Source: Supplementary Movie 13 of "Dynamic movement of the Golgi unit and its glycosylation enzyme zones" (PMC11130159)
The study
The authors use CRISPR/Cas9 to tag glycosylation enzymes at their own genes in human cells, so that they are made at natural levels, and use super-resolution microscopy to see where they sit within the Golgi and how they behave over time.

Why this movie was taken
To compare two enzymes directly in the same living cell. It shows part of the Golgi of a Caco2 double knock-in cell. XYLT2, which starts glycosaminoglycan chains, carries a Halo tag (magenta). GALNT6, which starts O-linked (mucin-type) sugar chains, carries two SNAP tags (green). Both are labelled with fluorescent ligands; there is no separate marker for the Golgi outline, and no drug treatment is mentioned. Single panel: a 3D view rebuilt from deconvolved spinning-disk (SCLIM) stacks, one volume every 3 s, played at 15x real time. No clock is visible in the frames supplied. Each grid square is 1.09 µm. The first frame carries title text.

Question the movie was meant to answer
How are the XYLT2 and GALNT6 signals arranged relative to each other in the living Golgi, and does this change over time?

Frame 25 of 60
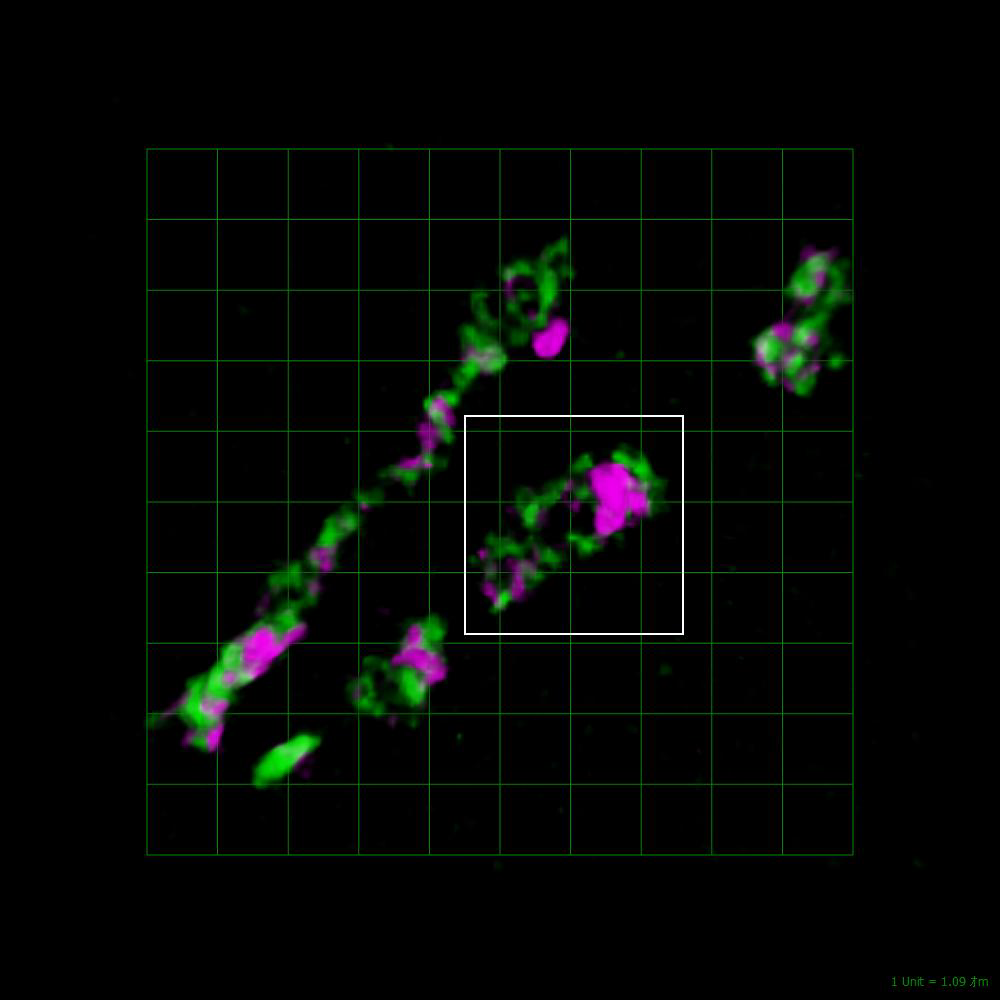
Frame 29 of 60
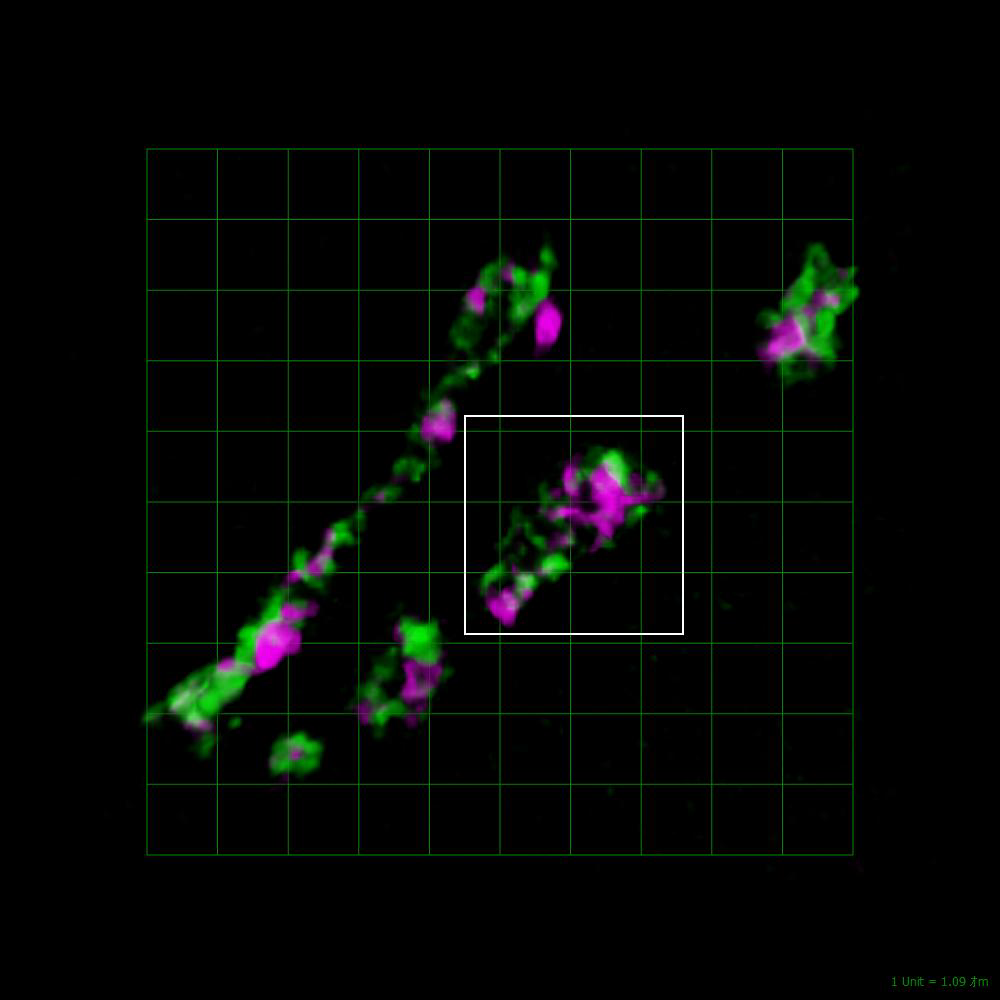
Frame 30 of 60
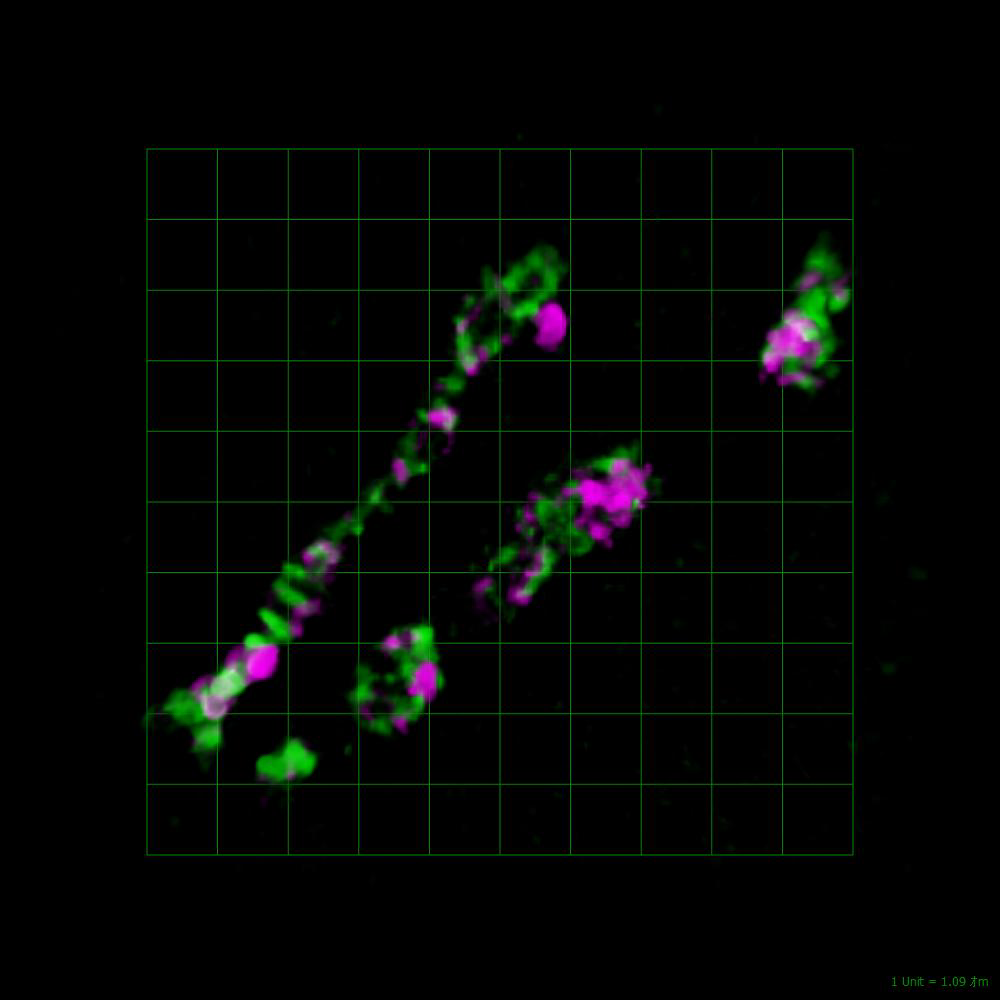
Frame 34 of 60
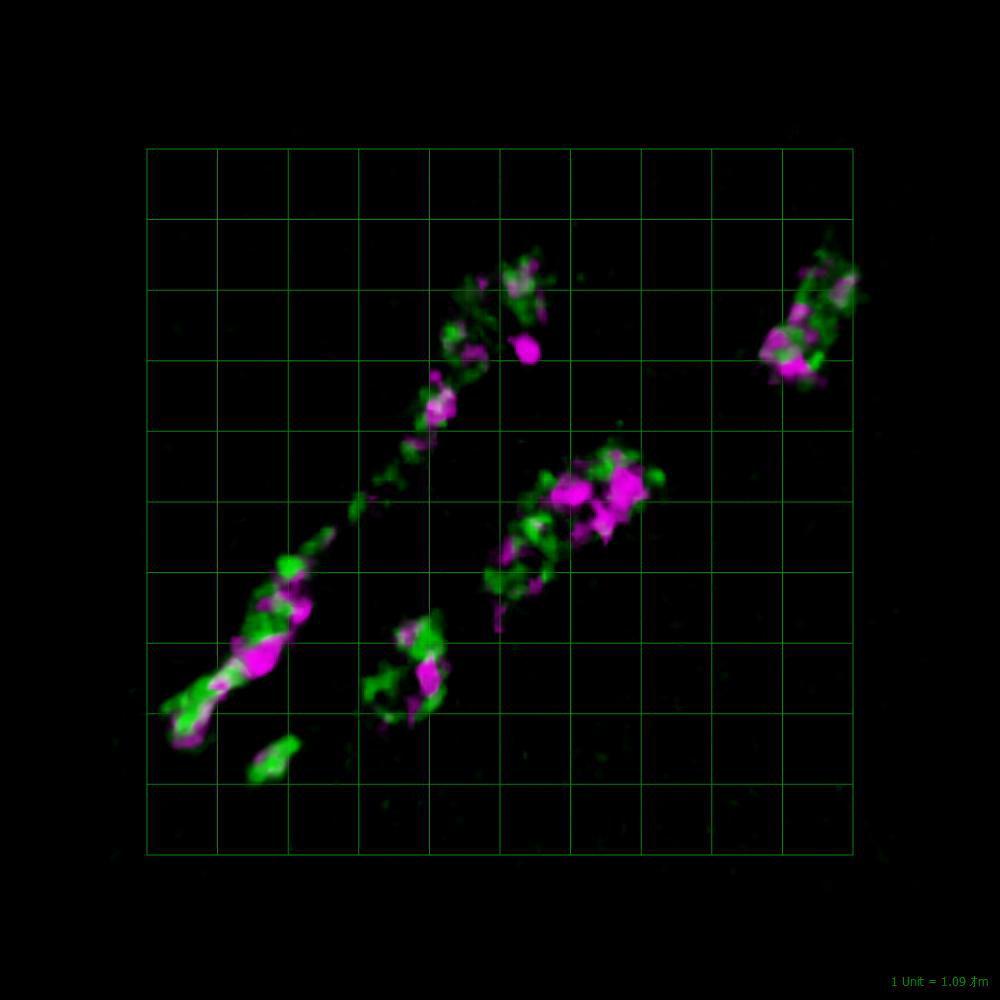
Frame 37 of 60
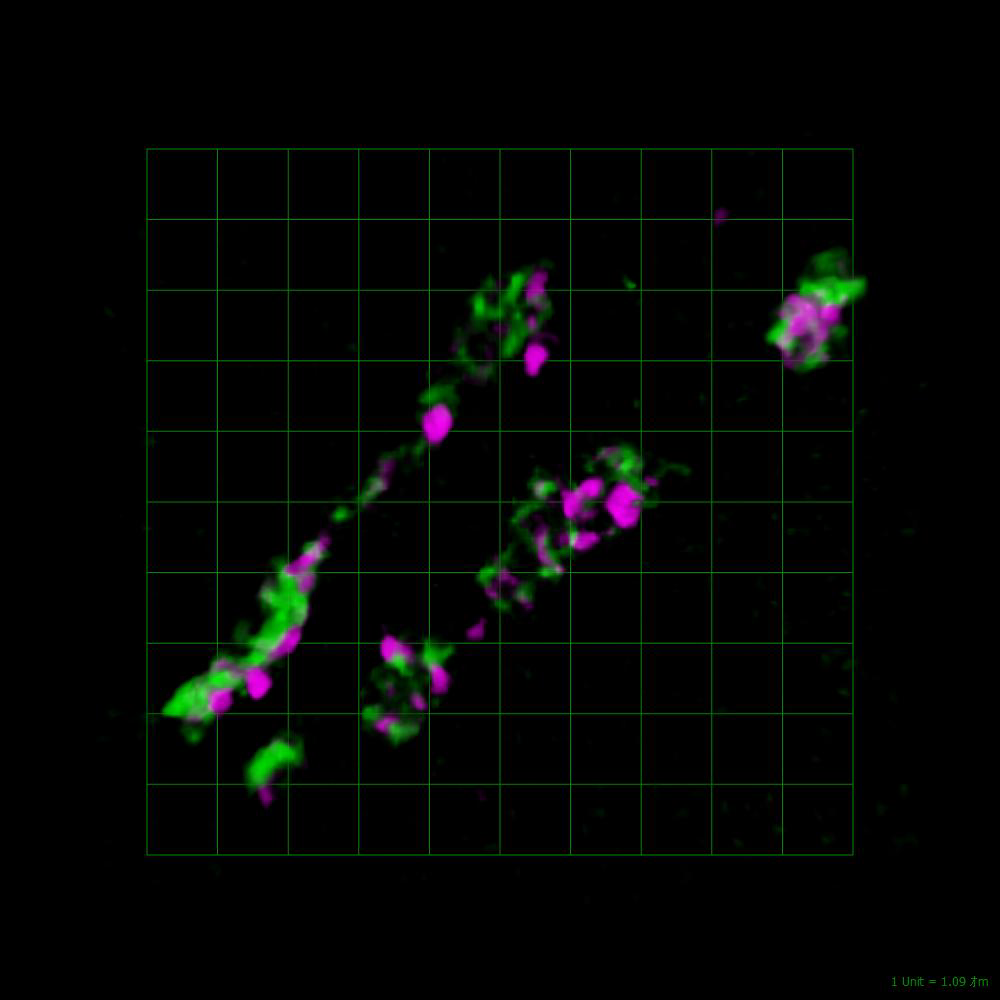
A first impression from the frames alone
A long-lived, GALNT6-poor XYLT2 body condenses from a ribbon patch and stays beside the Golgi. Seen: up to frame 24 XYLT2 here is an irregular bar along the mesh. From frame 25 it is mostly a compact body of about 0.4-0.5 µm beside GALNT6. It dims at 36, shows a thin XYLT2 bridge to a second XYLT2 spot at 44, flattens at 48, stretches at 56 and is compact again at 60. It neither leaves nor visibly fills with GALNT6 over about 105 s. Known: transport carriers usually leave within seconds to tens of seconds. Inference: this may be a stable XYLT2-rich subcompartment, such as a bulb on a tubule or a cisternal rim, held by membrane carrying neither label. Its identity through the dim and flattened frames is not certain.

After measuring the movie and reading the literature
A Golgi enzyme patch that seems to stay
In one living gut-derived cell, one half-micrometre patch rich in the sugar-chain-starting enzyme XYLT2 and nearly free of GALNT6 is seen beside the Golgi in almost every image for about 105 seconds, but whether it is one lasting patch or several in turn is not proven, and it is probably an exposed example of the enzyme zones the paper already describes.

First, what could not be tested: this cell has no membrane marker, the movie is a projection, and nobody bleached this body. Whether it is connected to the Golgi is therefore unknown. The finding rests on 1 body in 1 cell.

XYLT2 and GALNT6 start different kinds of sugar chain, and the source paper shows that each gathers in small zones that largely exclude one another. The first reader picked out a XYLT2 patch that seemed to round up and stay beside the ribbon for 105 s.

The patch is there. From frame 25 to 60 a XYLT2 body of median diameter 0.45 um lies about 0.07 um from the GALNT6 mesh in projection, with little or no GALNT6 over it in most frames. The separation depends partly on registration: the channels look offset by 0.25-0.3 um or more, and shifting them by 20 px drops GALNT6-free frames from 88% to 24%, although mean overlap stays low, 0.12 against 0.36 for other XYLT2 objects.

It does not condense sharply at frame 25. It shrinks over 31-36, losing 80-90% of its signal before most returns, with two faint candidates at 35-36. Identity is the weakest point. Its steps are shorter than those of frames shuffled in 18 s blocks (p=0.0035), but I chose the track by hand; size and brightness show no memory after 37; and automatic tracks are no longer than chance. Thin XYLT2 links are seen by eye in a minority of frames.

The XYLT2 form is not repeated. Movie 10 has XYLT2 patches within a golgin-84 ring, but for only 33 s. In Movie 9, one GALNT6 body, mostly free of golgin-84, stays near a unit for about two minutes. It is joined to a larger GALNT6 structure, at a low threshold, in 12 of 53 measured frames, and it is often farther away, 0.4-0.5 um. It appears unmarked in Fig. 6a. So 2 loosely similar events, in 2 of 5 movies, with different enzymes.

The best reading is a XYLT2 zone at the edge of a unit, possibly on a bulb or tubule; successive patches at one site are the main rival. The nearest known work is the source paper itself, which reports the zones, their exclusion and their rapid movement. What may be new is only the slow, parked behaviour of one such patch. A membrane marker, raw 3D tracking and bleaching of the body alone would decide.

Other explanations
1. Serial replacement by different XYLT2 patches (about 20%). For: 80-90% loss and return of signal, two candidates at 35-36, no memory in area or brightness after 37, chance-level chain lengths, and the paper's rapid zones and flickering XYLT2 recovery. Against: steps shorter than block-shuffled frames, on a hand-picked track.
2. A separate structure (carrier, small unit, or endosome/lysosome holding Halo ligand) near the ribbon (about 12%). For: usually no neck; this body and the Movie 9 body are both in the Halo channel. Against: it follows a bar on the mesh and is sometimes linked to other XYLT2.
3. Display or optical cause of the apparent separation (about 8%): channel offset, bleed-through subtraction, deconvolution, rendering or depth. For: 16-20 px offset in several regions, 36-40 px in the upper and centre regions; shifting by 20 px cuts GALNT6-free frames from 88% to 24%. Against: mean overlap stays at 0.12 or less; white overlap occurs elsewhere.
4. A carrier departing within seconds to tens of seconds: disfavoured if it is one object, since the site stays occupied.

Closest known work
Nearest, opened: PMC11130159 (the source). Same: XYLT2 zones that exclude GALNT6, near unit rims, in this very movie. Left as new: only that one such patch site outside the GALNT6 mesh stays occupied for about 105 s. PMC6294550, opened in passages: enzymes form a disk or inner ring inside the golgin rim of nocodazole-induced ministacks, some in distinct domains; no XYLT2 or zone lifetime in the passages read. PMC11926406, opened in passages: SCLIM shows different positions of enzymes thought to share a compartment; no zone lifetime found. PMC9263219 and PMC2732982, abstracts only: tubules between stacks and between cisternae. PMC7997971, abstract only: zones in the plant TGN by SCLIM.

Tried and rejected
Sharp condensation at 25: rejected by area. Track length as proof of persistence: fails, shuffled frames do as well; so the other long chains in this movie cannot be used as evidence that long-lived patches are common. Size or brightness continuity as identity: fails, no memory after 37. Channel offset as the whole cause of low GALNT6: not supported up to 20 px, untested beyond. Frozen or spliced frames after 20: none. A stable subcompartment peculiar to XYLT2: not supported, 0 repeats with XYLT2 and 1 loose counterpart with GALNT6.

